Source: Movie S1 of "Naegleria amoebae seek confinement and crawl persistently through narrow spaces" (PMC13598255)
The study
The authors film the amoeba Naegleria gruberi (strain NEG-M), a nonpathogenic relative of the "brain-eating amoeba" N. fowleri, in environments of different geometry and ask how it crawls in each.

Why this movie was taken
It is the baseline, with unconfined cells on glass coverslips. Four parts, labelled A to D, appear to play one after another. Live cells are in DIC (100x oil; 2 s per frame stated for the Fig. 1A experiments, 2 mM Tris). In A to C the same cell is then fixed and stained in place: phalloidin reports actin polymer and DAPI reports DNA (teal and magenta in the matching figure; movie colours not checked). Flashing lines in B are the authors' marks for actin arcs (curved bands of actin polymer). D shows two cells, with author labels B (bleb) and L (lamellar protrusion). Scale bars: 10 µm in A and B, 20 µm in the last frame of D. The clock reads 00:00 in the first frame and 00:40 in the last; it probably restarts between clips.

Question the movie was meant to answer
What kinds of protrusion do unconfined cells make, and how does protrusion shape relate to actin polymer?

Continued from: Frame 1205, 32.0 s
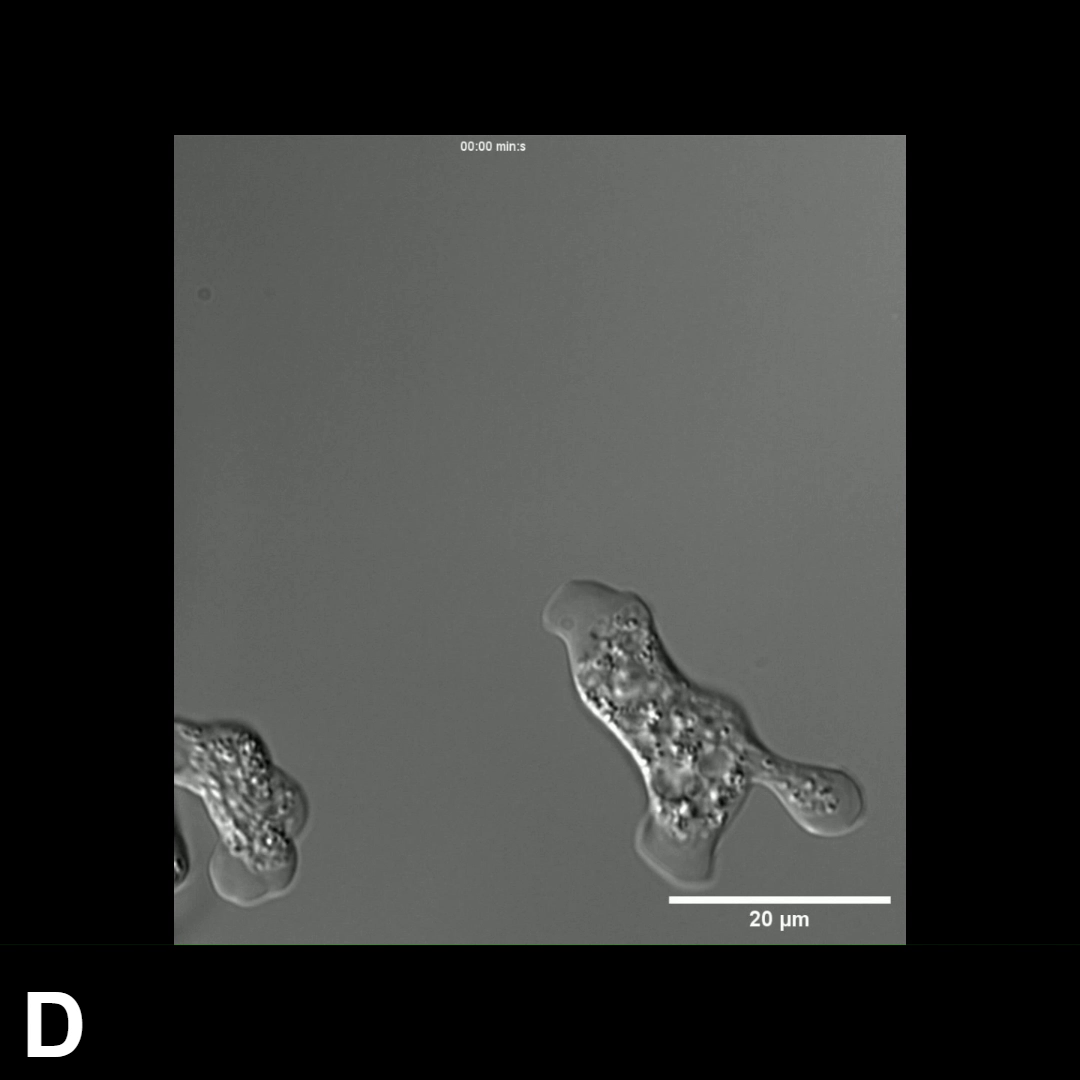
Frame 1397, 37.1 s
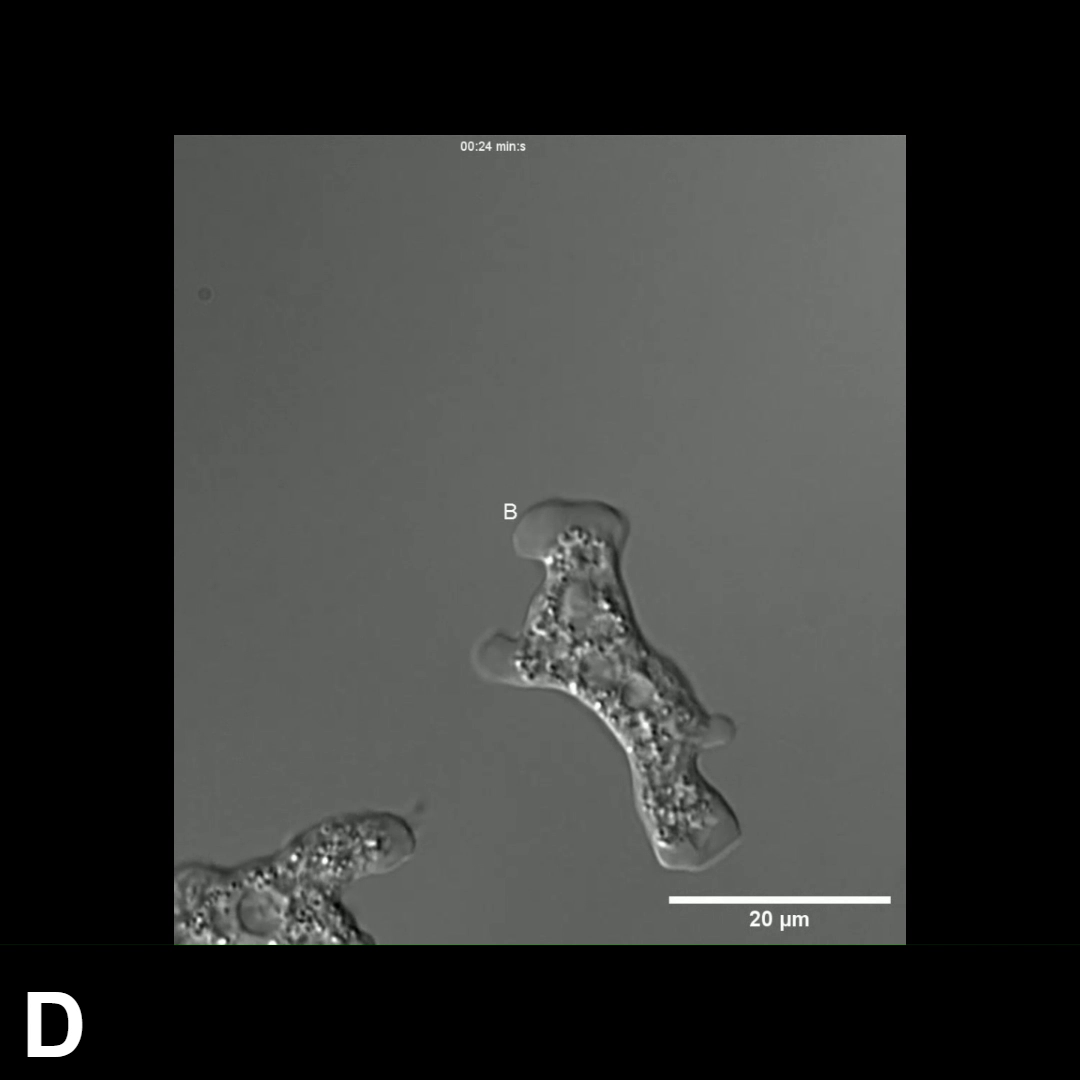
The amoeba advances by repeatedly reworking its front, about 7 µm in 24 s (0.3 µm/s), slower than the earlier cells. The cap turns angular by 4 s. At 8 s the authors mark a smooth, clear dome at its peak as a bleb, and at 10 s the neighbouring rounded lobe too; by 12 s both have joined into one angular sheet, which they mark L at 14 s. At 20 s another dome, about 7 µm wide, has replaced the leading corner. It then widens to about 10 µm without advancing while granules enter its neck, again marked B. Pressure probably bulges membrane that actin then rebuilds and reshapes, so my sorting by outline alone was too simple: one site alternates between both forms.

The side arm was a tail. It loses its granules between 16 and 20 s, then withdraws about 9 µm by 24 s, leaving a small knob; contraction there may feed the last dome's widening. The angular far lobe stays clear and nearly in place, so the cell stretches to about 35 µm, possibly because that end adheres.

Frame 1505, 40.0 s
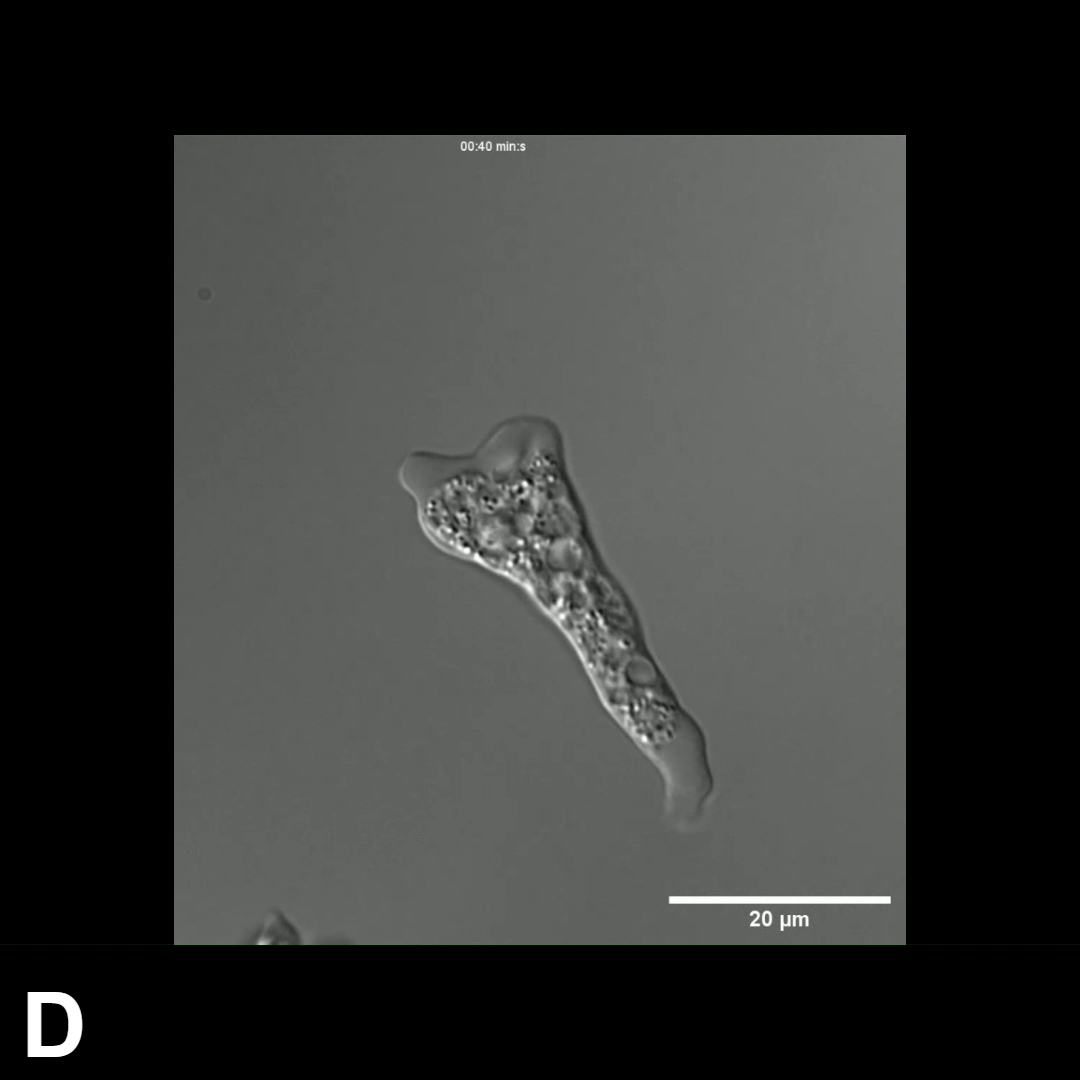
The amoeba converts its front from bleb to lamella and then domes out again. The side of the last dome swells into a smooth, clear bulge 2 s later (B). By about 30 s it has merged into a broad rim, now marked L; a notch then divides the rim, and by 40 s a rounded dome about 7 µm wide leads beside an angular remnant. Actin probably rebuilt the bulge as a sheet before pressure lifted a new bleb, though D has no stain to test this.

The front gains about 8 µm in 16 s (0.5 µm/s). The small knob left by the old side arm is absorbed, and the far lobe becomes the tail: granules leave it, and small clear knobs come and go before it narrows. Its tip lags, stretching the cell to about 40 µm, so contraction probably drives cytoplasm forward before that end lets go. Unconfined cells thus mix both protrusions, and C's phalloidin links lamellae to dense polymer and blebs to rims and arcs.

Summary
Unconfined *Naegleria* crawl with two actin-based protrusions. Assembling networks probably push out thin lamellae, while contraction-driven pressure probably inflates blebs that cytoplasm then fills.
- A (0–7.2 s): One cell tested several lamellae, then kept one front as a side arm became its tail. After fixation, which visibly altered its edges, phalloidin was richest in the front sheet.
- B (9.8–16.8 s): A second cell travelled about 29 µm in 40 s of clip time (0.7 µm/s) by repeatedly extending and filling clear lobes. Its stain showed curved actin bands inside two protrusions.
- C (17.2–27.6 s): A third advanced at about 0.9 µm/s, then almost stopped. Once fixed, it had dense lamellar polymer near the glass and rounded, arc-bearing blebs near its top.
- D (about 28–40 s): Two live cells mixed both types. The first spread a sheet while blebbing in steps; the second alternated forms at one front and stretched to about 40 µm as its rear lagged.

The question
The movie answers partly. It shows clearly that unconfined cells make lamellar protrusions and blebs, often together (31.6, 37.1 and 40.0 s). It links shape to polymer less firmly: broad sheets are actin-rich throughout (7.2 s; C's low focal plane, before 25.6 s), whereas rounded lobes have polymer rims and internal arcs (14.5, 16.8, 25.6 and 27.6 s). In C the smaller arc lies within about 0.5 µm of the leading edge seen at 14–16 s of clip time, which supports abandoned cortex; the broad arc mostly follows the final margin and is probably a bleb's working cortex. Exceptions remain, since B's flank dome, the remnant of an older lobe, was filled with polymer and lacked a clear basal arc, and D's outlines changed type within seconds, as the authors' own labels show. Few cells were stained, each only once and after fixation had distorted some edges. Membrane detachment, arc formation and myosin activity were never seen directly, and myosin 2's role in *Naegleria* crawling is untested (PMC12139777).

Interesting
1. Blebs sit above a lamella in C (25.6 s). Adhesion may favour sheets below while free membrane blebs above. The height difference is fairly certain in this one cell; the cause is a guess. Test with fast volumetric imaging of live actin and membrane markers on surfaces of different adhesiveness.

2. Tails lose their granules before retracting. C's arm, the tail of D's first cell and the side arm of its second did so, and D's final tail is clear at 40.0 s. Contraction may squeeze organelles forward, or a gel may exclude them. The sequence is well supported in three tails; the mechanism is uncertain. Test by tracking granules with a myosin II reporter, with and without inhibiting contraction, after checking that the inhibitor works in *Naegleria*.

3. Actin rings about 3 µm wide lie inside B and C (14.5 s; C's low plane). They may coat macropinosomes, though folds could look similar. Confidence is low to moderate. Test with fluorescent dextran uptake, a membrane stain and optical sectioning, asking whether each ring encloses dextran.

